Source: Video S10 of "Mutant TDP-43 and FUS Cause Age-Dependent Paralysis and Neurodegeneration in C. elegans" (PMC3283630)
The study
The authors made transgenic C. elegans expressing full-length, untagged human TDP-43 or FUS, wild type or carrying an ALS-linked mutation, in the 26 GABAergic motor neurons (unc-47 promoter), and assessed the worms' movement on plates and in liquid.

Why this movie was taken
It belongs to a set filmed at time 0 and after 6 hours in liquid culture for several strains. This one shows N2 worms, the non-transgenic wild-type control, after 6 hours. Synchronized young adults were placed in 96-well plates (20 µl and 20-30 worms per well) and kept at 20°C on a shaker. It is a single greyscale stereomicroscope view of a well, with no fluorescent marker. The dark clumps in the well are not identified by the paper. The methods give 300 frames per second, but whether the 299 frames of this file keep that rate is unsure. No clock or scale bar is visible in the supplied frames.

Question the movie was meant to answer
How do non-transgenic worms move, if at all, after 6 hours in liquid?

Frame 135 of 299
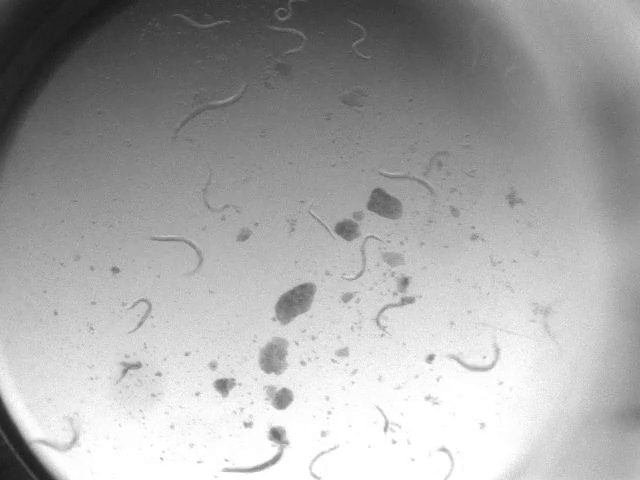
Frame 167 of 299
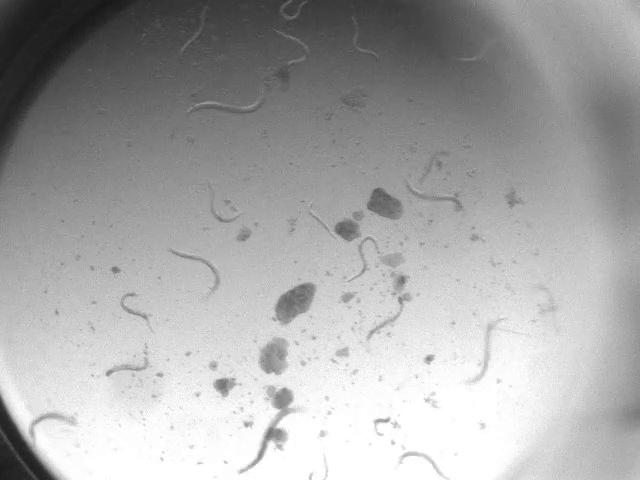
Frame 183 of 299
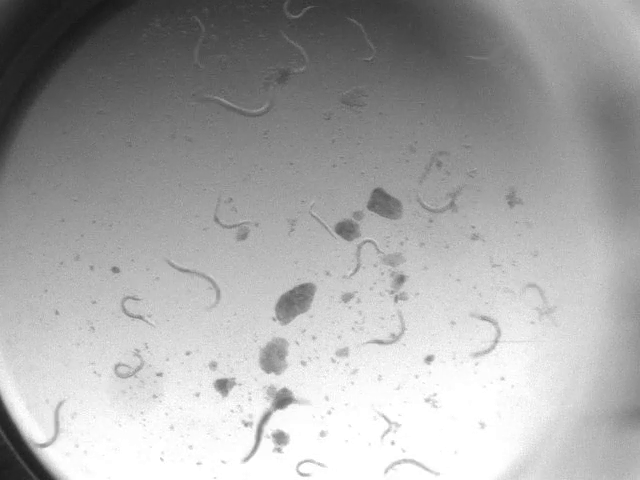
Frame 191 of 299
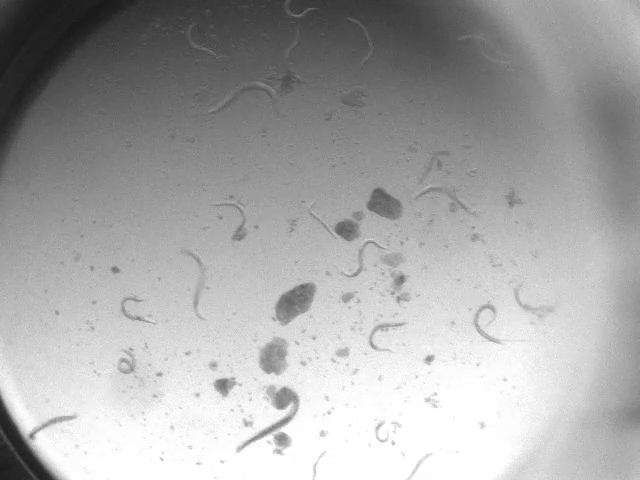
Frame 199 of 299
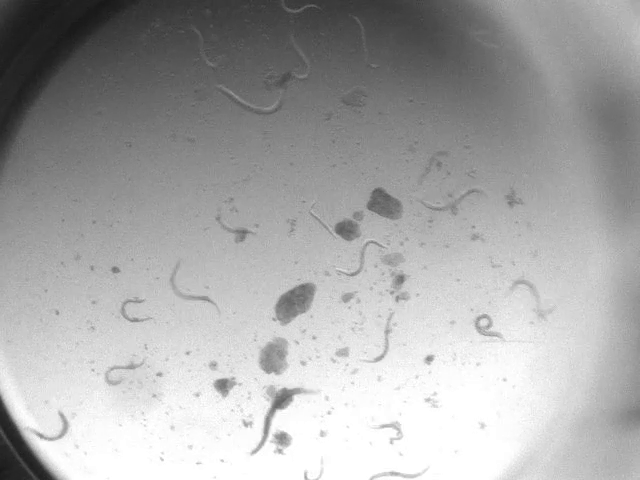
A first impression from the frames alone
Coiling episode coincides with a reversal of travel: the worm heads away from a speck, coils, then comes back to it. Seen: after passing the speck (about 77-120), this worm drifts away from it until about 191. It is tightly coiled at 196-213 and ringed again near 230, with little displacement. It then travels back until one tip meets the speck (about 254-299). The notes call coils probable turns but never tie one to a heading change. The left-hand C-shaped worm gives weaker support: it advances steadily until its ring at about 238-247, then its centre moves little and sideways. Inference: these coils may be reorientation manoeuvres in a working animal, not failed alternation. That would affect how coiled worms are scored in swimming or paralysis assays. Two animals are too few to exclude coincidence or boundary effects.

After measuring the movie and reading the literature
A swimming worm coils, then turns around
One normal worm swimming in a small well curls into a tight ring for about 20 movie frames and comes out swimming head-first in nearly the opposite direction, most likely the known coil-and-turn steering move of this animal.

A young wild-type C. elegans, six hours into liquid culture, swims past a speck, curls into a ring, and returns. The first reader asked whether such coils steer the worm rather than mark motor failure. For coils in general, my test did not show it: nine automatic detections gave no significant difference from coil-free swimming (p=0.21), and some were false. What follows is about one animal.

In that animal the event is real. It moves from 29 to 75 pixels from the speck, shifts only 3.6 pixels over frames 187-217, and comes back to 25 pixels. Its head-to-tail axis drifts 13-27 degrees per beat before the coil, jumps by about 159 degrees across it, and then settles. One end curls in, a tip appears on the far side of the ring, and that tip sweeps out to lead.

The worm probably did not just back up. Bends run from the leading end backwards both before and after, though less cleanly after. The darkness pattern along the body matches better if the same end leads throughout (correlation 0.92) than if it is flipped (0.63); body width agrees only narrowly, 0.85 against 0.76. The crossing itself is not resolved.

Could it be chance? Among coil-free worms that really travelled, 0 of 14 tracks turned by 140 degrees or more; the target turned 144 by the same measure. With a looser travel limit 7 of 38 did, mostly worms wriggling in place, and I set the stricter limit after seeing that.

A second worm changes heading by about 100 degrees across its ring but travels little. In five other movies I saw held rings in three and a clear coil-then-reversal in none. A mutant TDP-43 worm curled slowly and uncoiled with little travel. A ring alone therefore does not separate a turn from a fault. The trigger is untested; a displaced fibre leaves touch possible.

In the passages read, the source paper scores only paralysis, and Figure 10 plots only that. The behaviour is known: the nearest paper I opened says worms were earlier reported to use such turns to change swimming direction. CeleST scores curling in swimmers, and coils on agar have been resolved as turns. A 2009 study of turning swimmers could not be opened.

What is left is a caution: a worm seen curled and still for about 20 frames may be turning. How often needs longer, sparser films.

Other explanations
1) Backing up with no turn (0.05): the axis flips, bend direction and body profile say the same end leads. Not zero: the crossing at 205-214 is unresolved, post-coil lags are weak near the ends, and the width margin is small.
2) Failed alternation or cramp with passive rotation (0.07): the worm beats regularly before and swims after. Contrast, n=1: an mTDP-43 worm (85-139) coils slowly and uncoils with little travel.
3) Coincidence of coil and heading change (0.08): 0 of 14 travelling coil-free tracks matched it, but 7 of 38 did with the loose limit, and the pooled coil test was null.
4) Touch as the trigger (about 0.3, compatible with a turn): a faint fibre near the head moves at about 124-168 and lies by the tail at 190-214. One event; untestable.
5) Attraction to the speck: one return, untestable.

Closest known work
Nearest opened: PMC3391229 (passages). It models omega and loop turns in crawling worms and states, citing earlier reports, that the worm uses omega turns (symbol dropped in the extracted text) for changing swimming direction. Same phenomenon; it says a detailed swimming analysis is still needed.
PMC4102393 CeleST (passages): scores 'curling' (O or 6 shape) in swimming worms, which rises with age; cites Srivastava 2009 for swim turning. Same posture, not tied to heading in the passages read.
PMC5030097 (passages): coils on agar resolved as omega and delta reorientations.
PMC9798981 (passages): abstract mentions randomly swimming worms with omega turns.
PMC11057871 (passages): mechanics of omega and delta turns.
PMC2724359 (Srivastava 2009, turning in swimming worms): not in the open collection, not read.
Left as new: only one measured example in a crowded 6 h paralysis-assay well.

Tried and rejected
Pooled coil test: 37 detections in six movies, 9 usable with short windows; p=0.21. Those 9 include near-zero changes (5 and 9 deg) and false detections (cropped or fragmented worms). The target itself scored 33 deg there: its track ended at 234 and the short window sampled the stall before the second ring.
Loose matched control: 7 of 38 coil-free tracks reached 140 deg and 9 of 38 reached 100 deg, so a large change alone is not specific to coils.
Front-back asymmetry as a head marker: unreliable. Strain and 0 h versus 6 h rates: not compared, too few true events and unequal contrast.

